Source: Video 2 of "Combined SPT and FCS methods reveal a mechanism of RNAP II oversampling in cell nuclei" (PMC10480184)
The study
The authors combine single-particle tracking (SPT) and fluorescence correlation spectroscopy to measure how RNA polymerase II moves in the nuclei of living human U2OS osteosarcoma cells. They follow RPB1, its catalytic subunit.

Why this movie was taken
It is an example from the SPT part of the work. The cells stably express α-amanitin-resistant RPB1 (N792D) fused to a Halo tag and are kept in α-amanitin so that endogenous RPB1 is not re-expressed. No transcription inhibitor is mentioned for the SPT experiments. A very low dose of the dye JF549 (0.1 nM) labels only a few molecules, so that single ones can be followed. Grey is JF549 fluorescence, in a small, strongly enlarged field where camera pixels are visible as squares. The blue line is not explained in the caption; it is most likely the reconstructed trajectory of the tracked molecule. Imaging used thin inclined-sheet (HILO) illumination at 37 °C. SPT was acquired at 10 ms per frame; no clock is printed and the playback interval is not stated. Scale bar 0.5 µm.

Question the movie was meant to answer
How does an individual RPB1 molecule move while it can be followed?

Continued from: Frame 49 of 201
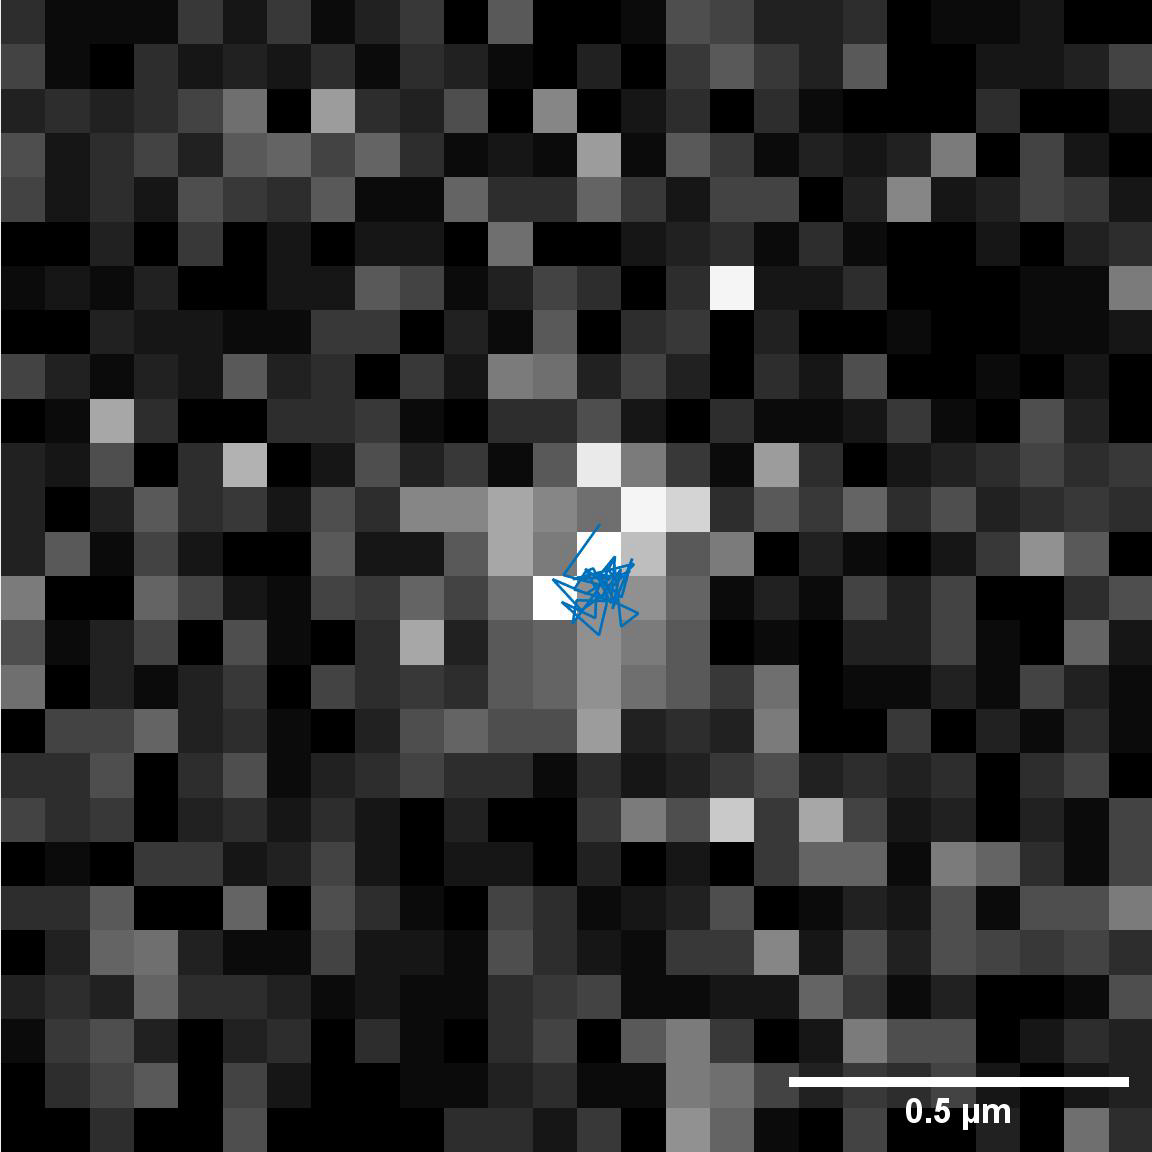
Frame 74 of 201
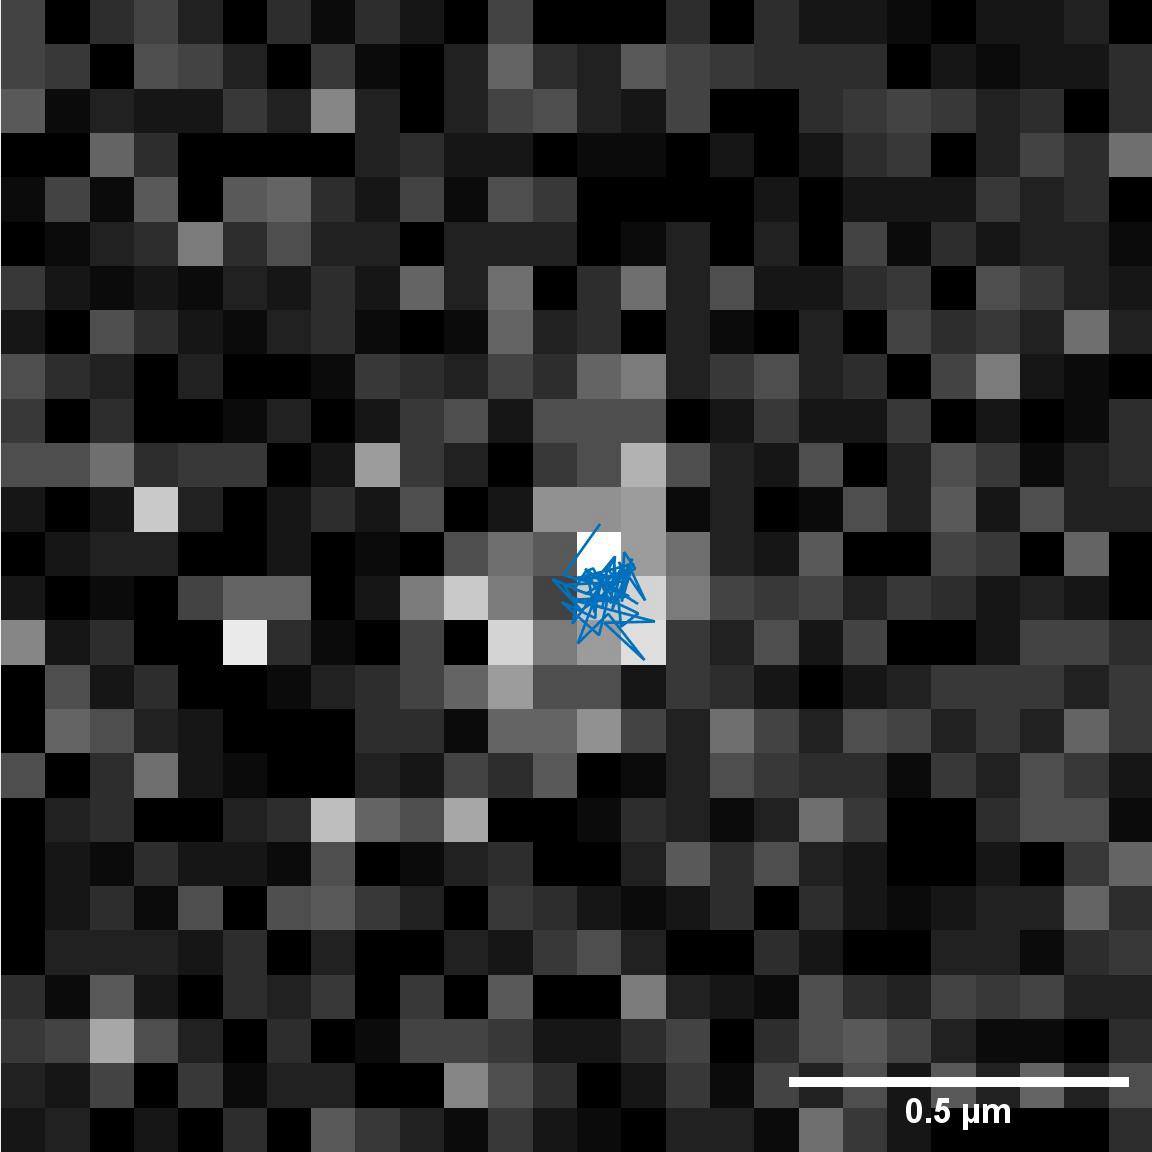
The polymerase is still held, but its range has widened because the place holding it has shifted: after about 730 ms (at 10 ms per frame) RPB1 has not escaped, though its excursions now reach further to one side. Until about frame 57 it mostly retraces familiar ground. From about frame 61 it pushes outward on one flank, and by frame 70 it has made its longest excursion, roughly 130 nm from the centre of the cloud. Individual later positions fall back inside.

Without the outlying first point, the cloud has grown from about 120–135 to 175 nm, more than the slight widening I expected from extra samples. The extreme single positions could be poor localisations, but the RPB1 signal averaged over ten frames also sits about 60 nm further along this flank in frames 61–70 than in frames 51–60, and stays displaced until frame 74. That is several times the uncertainty of such an average, so slow movement of the bound locus is probable and a strictly fixed mean position is now unlikely. The smallness of the shift argues against release, but the kind of binding remains unknown.

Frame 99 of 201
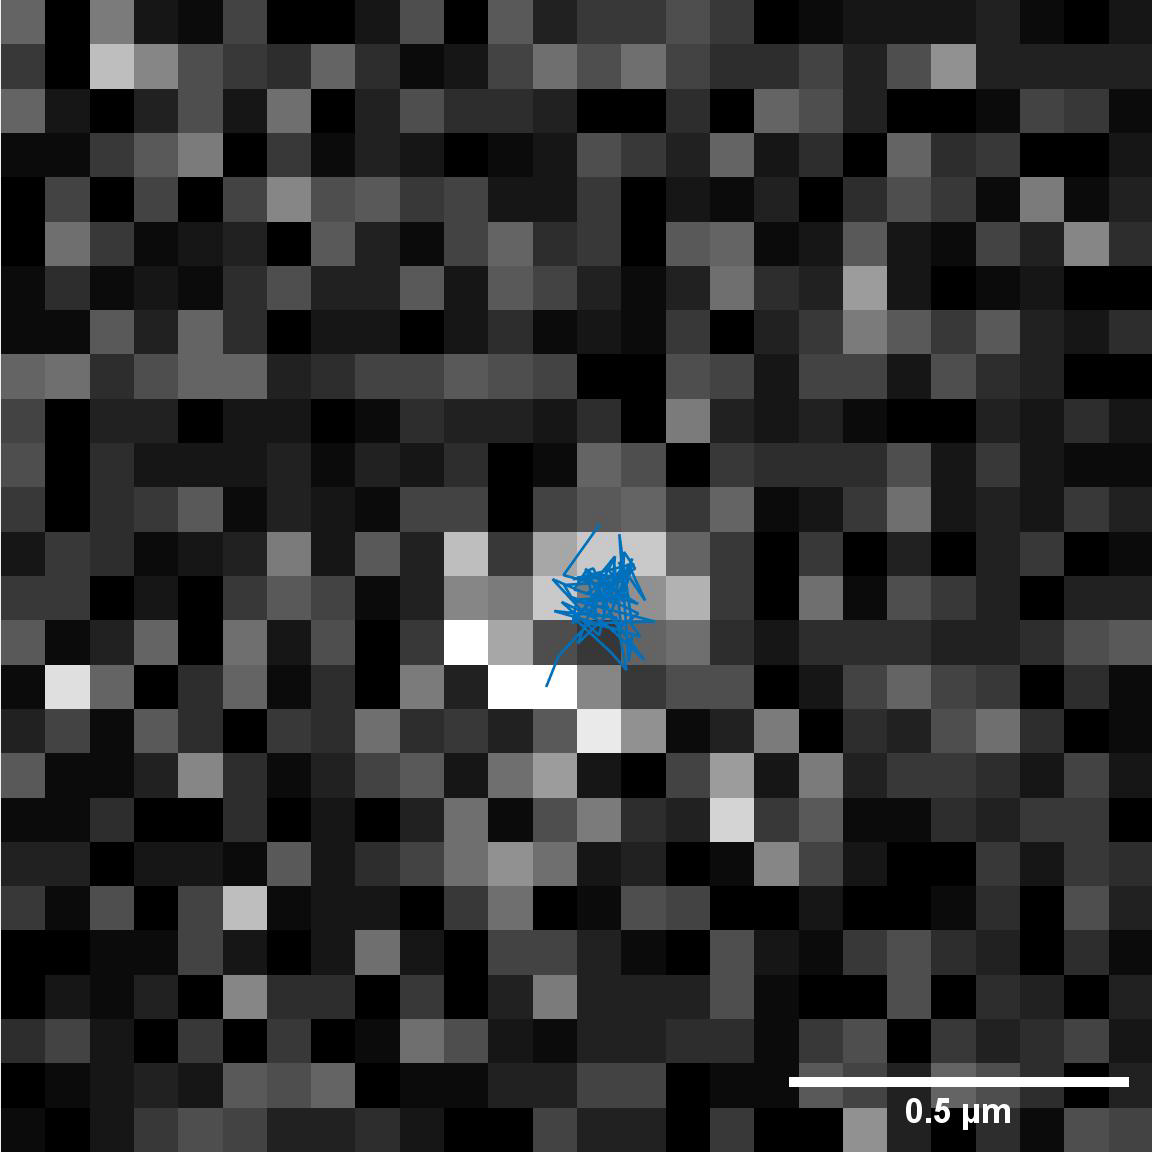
The polymerase has not broken free, but the place it is held is moving. Until about frame 82 RPB1 retraces familiar ground; at frame 87 its track jumps roughly 180 nm in one frame to a new extreme on the side near its first position, then comes straight back. The light moves only about half as far, so this jump is largely localisation error. From about frame 91 it repeatedly reaches the opposite side, and the track now ends some 160 nm from the cloud's centre, its longest excursion yet. Ignoring the first point, the positions span nearly 250 nm, up from 175 nm.

Averaged over frames 91–100, the RPB1 signal itself lies about 80 nm from its mean place in the first half second, so the displacement is real and not just a few bad positions. It built up over some 400 ms, far too slowly for free diffusion, so slow movement of the bound chromatin is probable, which weakens my early picture of a fixed anchor. The total RPB1 signal has not risen, so a second labelled molecule pulling the position is unlikely. Early loosening cannot be excluded until the molecule returns or departs.

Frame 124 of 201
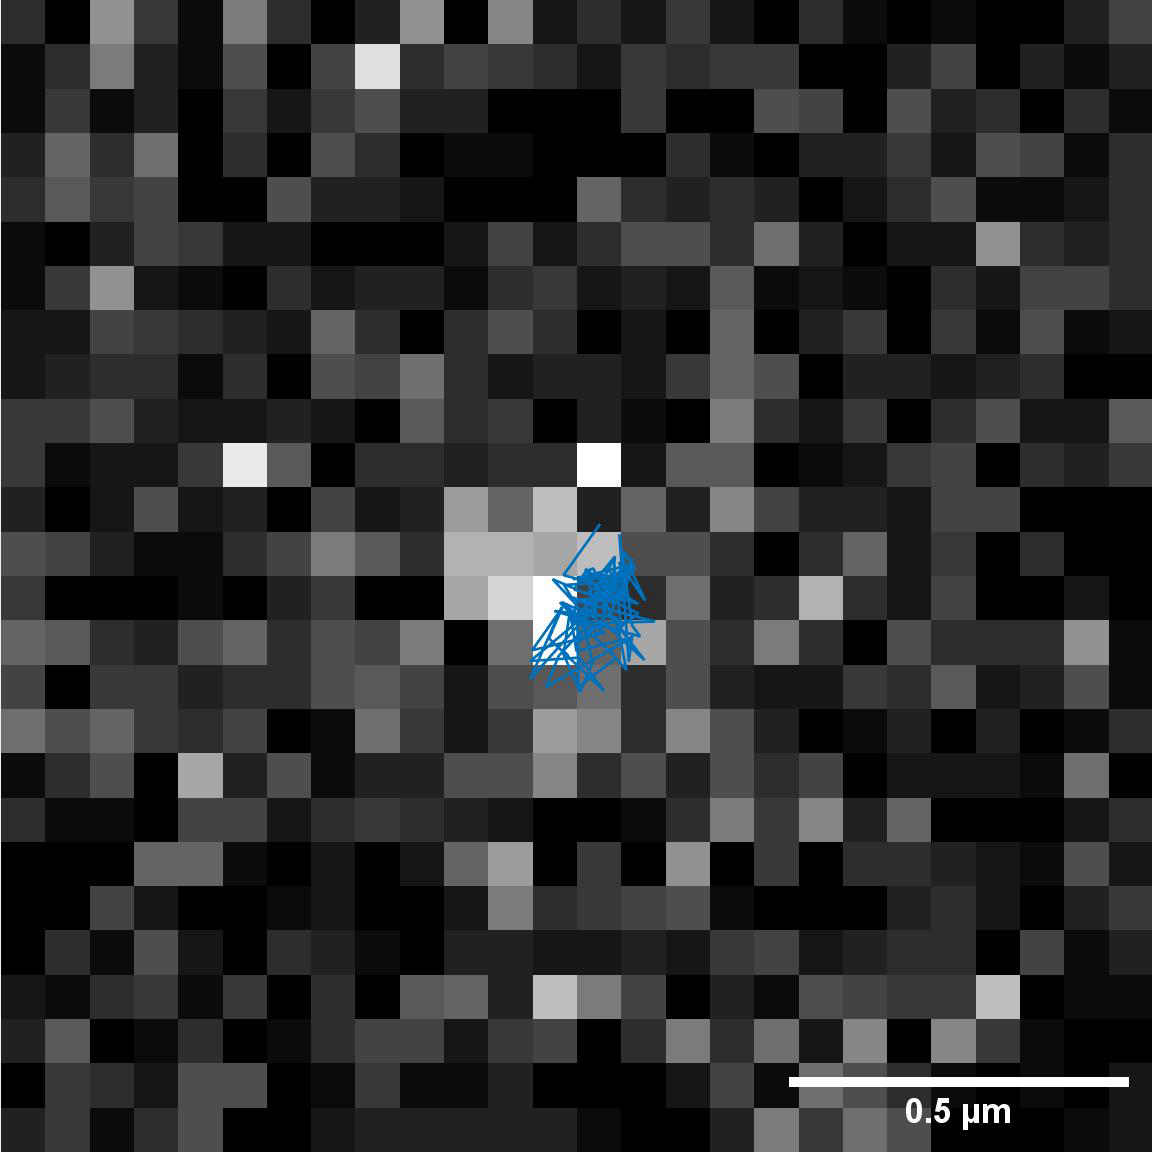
The polymerase is still bound, and the locus holding it has moved: RPB1 neither escaped nor settled back into its old range. It returned inward by about frame 103 and reached the far edge again by frame 107. From about frame 116 it pushed out on the same flank, and by frame 124 it had made several passes there. This argues against the early loosening I left open, since release should have carried it away within tens of milliseconds.

The track has filled in and widened to about 180 nm, but its longest span is still only around 250 nm. The RPB1 signal averaged over frames 101–120 lies roughly 95 nm from its mean place in the first half second, several times the uncertainty of that average. In human cells, single nucleosomes wander about this far in a second and are confined to a radius of roughly 140 nm (PMC6504897). Elongation at known speeds would add only some 10–30 nm over 1.2 s, so transcription alone is unlikely to explain the shift. A small drift of the whole nucleus could add to it, because the field holds no second landmark. RPB1 signal spills beyond the track on this flank much as it did at the start, without becoming stronger overall, so it does not call for a second molecule.

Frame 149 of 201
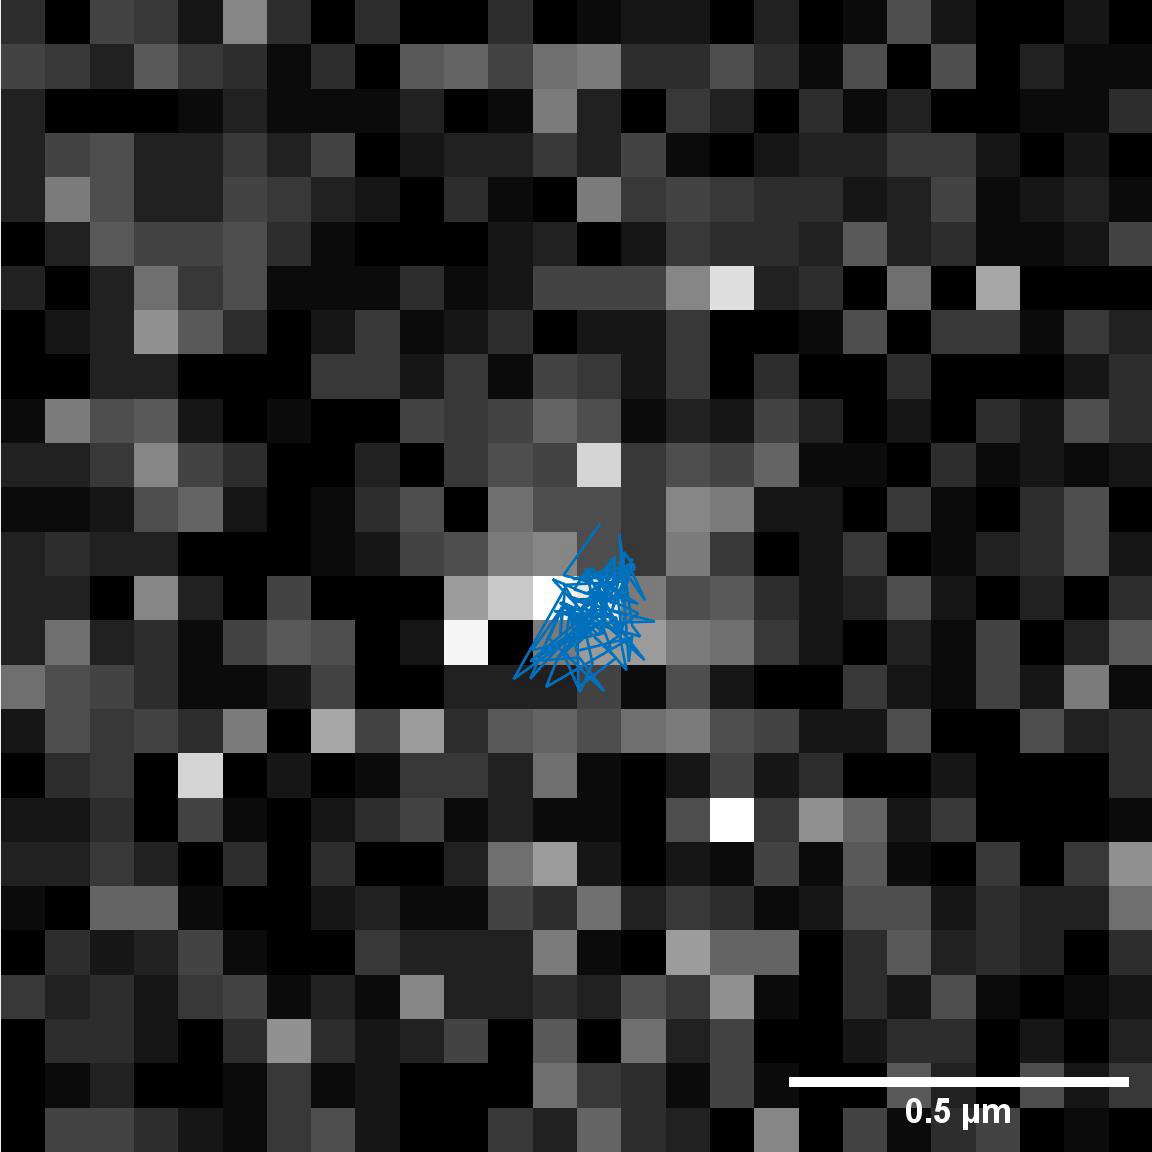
The polymerase remains chromatin-bound at about 1.5 s (at 10 ms per frame), and the locus holding it is drifting back toward its earlier place. At about frame 128 RPB1 made one excursion about 25 nm beyond its previous limit on the far flank, some 150 nm from the cloud's centre. After that the outline hardly changes for about 200 ms, and new segments mostly cross ground already covered. Without the first point, the track now spans roughly 265 nm.

Averaged over ten frames, the RPB1 signal still lay some 55 nm from its first-half-second position in frames 131–140, but only about 30 nm away in frames 141–149, down from about 95 nm. This weakens my idea of a lasting shift of the locus: the chromatin more likely wanders within a limited territory, held back by its polymer connections and neighbours, although one outward and return movement is too little to prove a limit. The RPB1 signal strengthens and fades without departing. In other work, promoter-bound polymerases often last seconds and elongating ones far longer, so this residence fits either state.

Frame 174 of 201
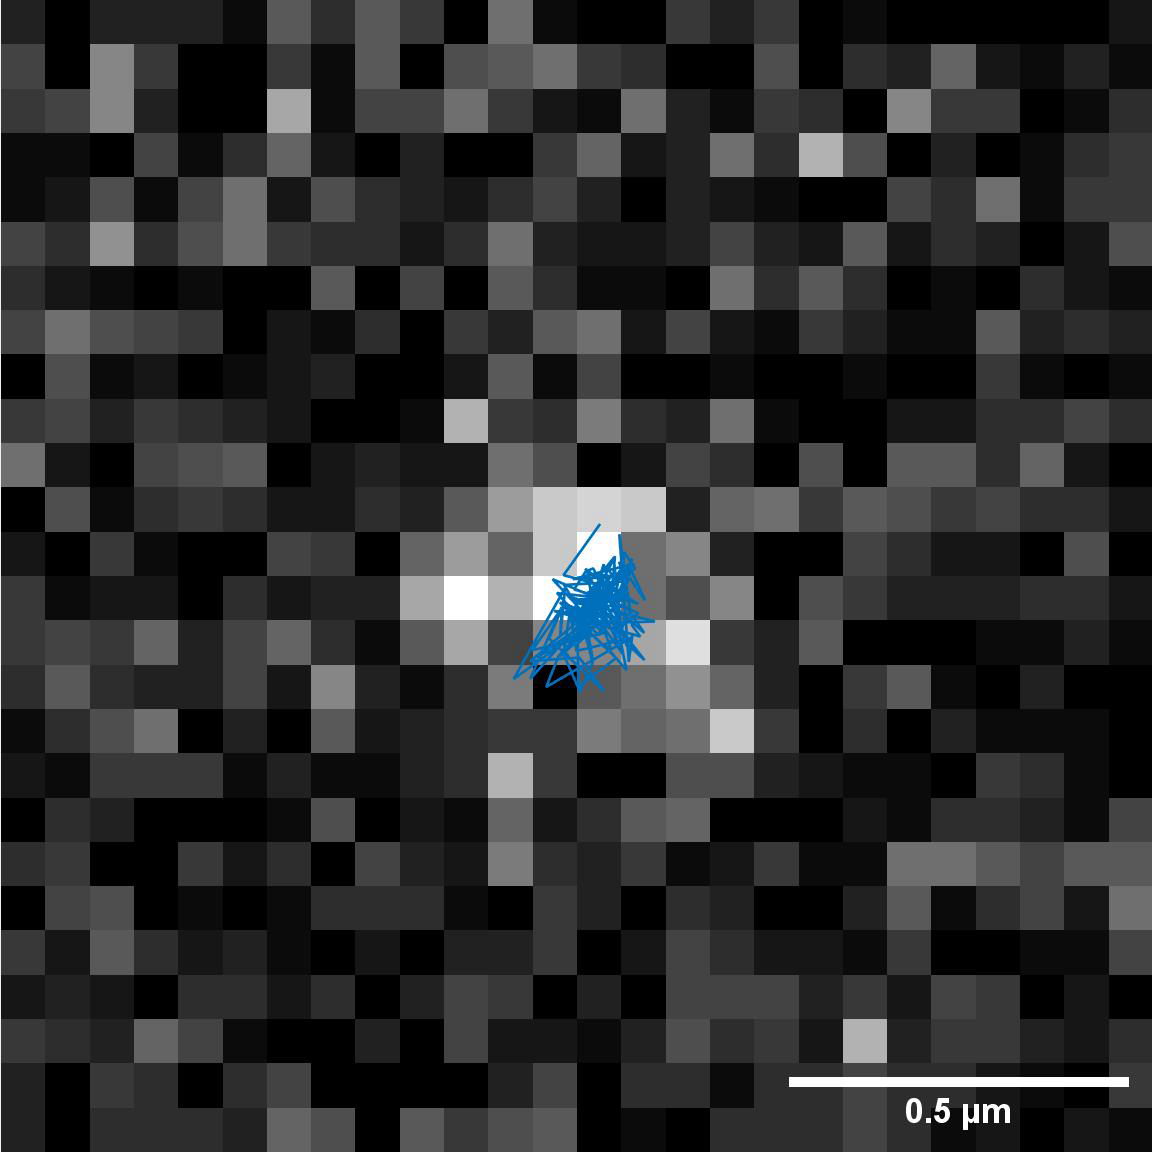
The polymerase is still chromatin-bound after about 1.7 s (at 10 ms per frame), has reached no new limit, and is back close to where it began. Since about frame 128, RPB1 has stayed within an outline of roughly 265 nm, without the first point. New segments only thicken its middle and the part nearer the starting position, leaving the far flank almost unvisited, and the averaged RPB1 signal lies within about 25 nm of its place in the first half second. This return argues further against the lasting shift of the locus I inferred around frame 124; a wandering locus drawn back by its chromatin connections fits better. An unconfined locus could still retrace its path by chance over some 450 ms, so confinement is likely rather than proven.

The RPB1 signal flickers but persists, so neither release nor bleaching has ended the observation. Its brightest part often falls on the same side of the track, as it did in the first frames, which fits a constant overlay offset of about 35–40 nm and leaves the measured range unchanged. The steady total signal gives no sign of a second labelled molecule. The kind of binding remains unresolved.

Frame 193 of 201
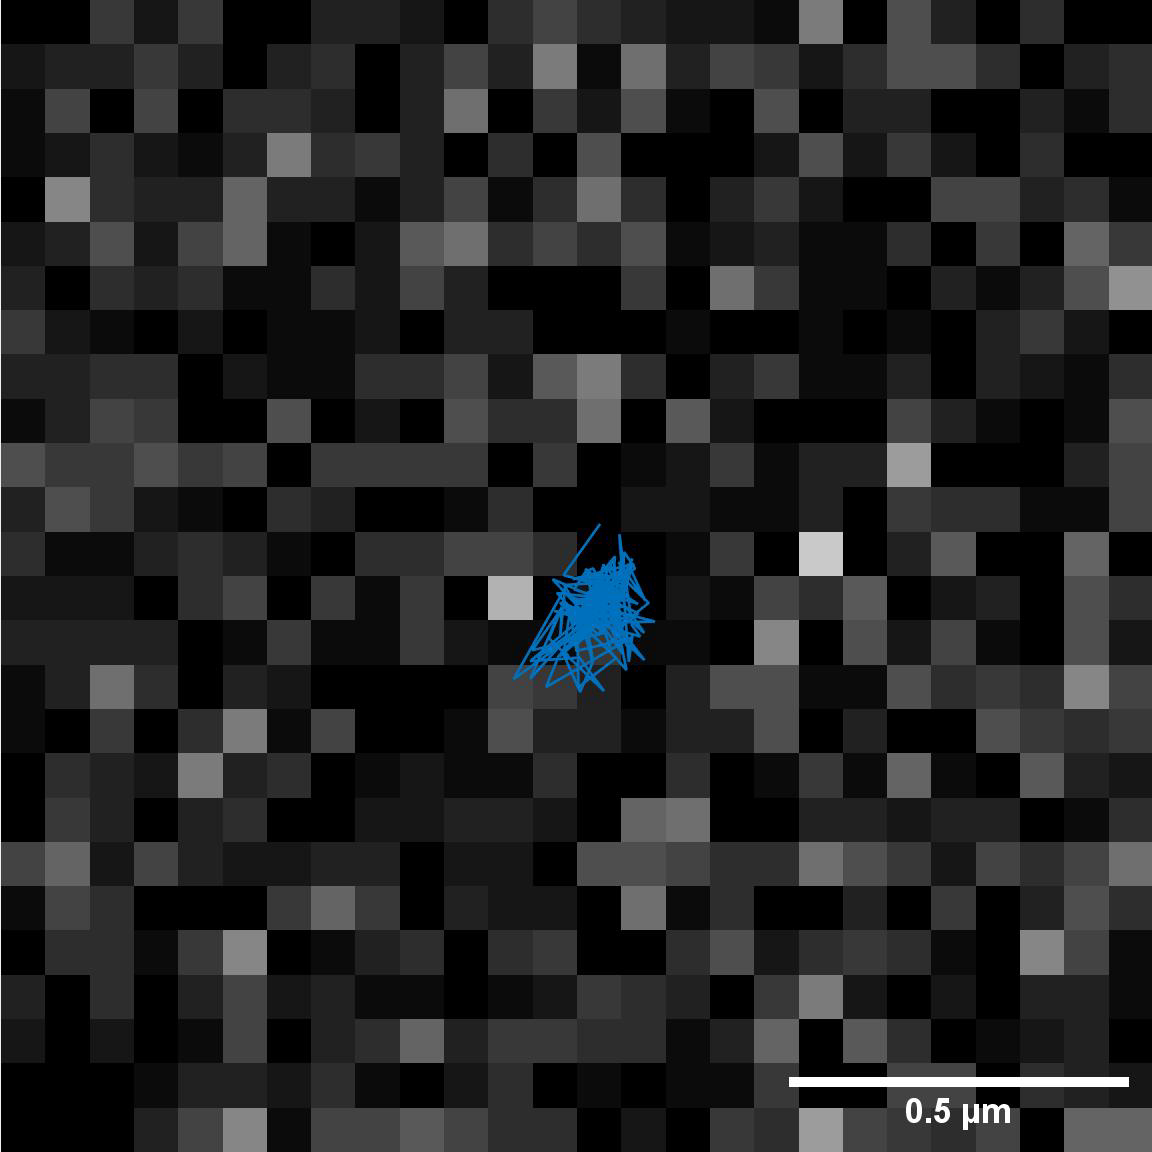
The RPB1 molecule can no longer be seen, but this most likely marks the end of its dye rather than the end of its binding. Its signal is at full strength through frame 192 and is at background in frame 193, so it vanishes within a single 10 ms frame, without dimming first. JF549 photobleaching or a dark state would switch off one dye in one step and in place like this. Release is less likely: a free polymerase at a few µm²/s would move only about a quarter of a micrometre along the optical axis in 10 ms, so it should usually have left at least one blurred or displaced spot, and none is seen. Return of the signal would point to blinking or axial movement.

Until then the polymerase only retraced its roughly 265 nm range, thickening the centre of the track, and its average position had returned to within some 15 nm of that in the first half second, so limited wandering with its chromatin remains the best reading. All of its light vanished in one step, off-track light included, as expected of a single labelled molecule. The visible residence, about 1.9 s, is therefore a minimum.

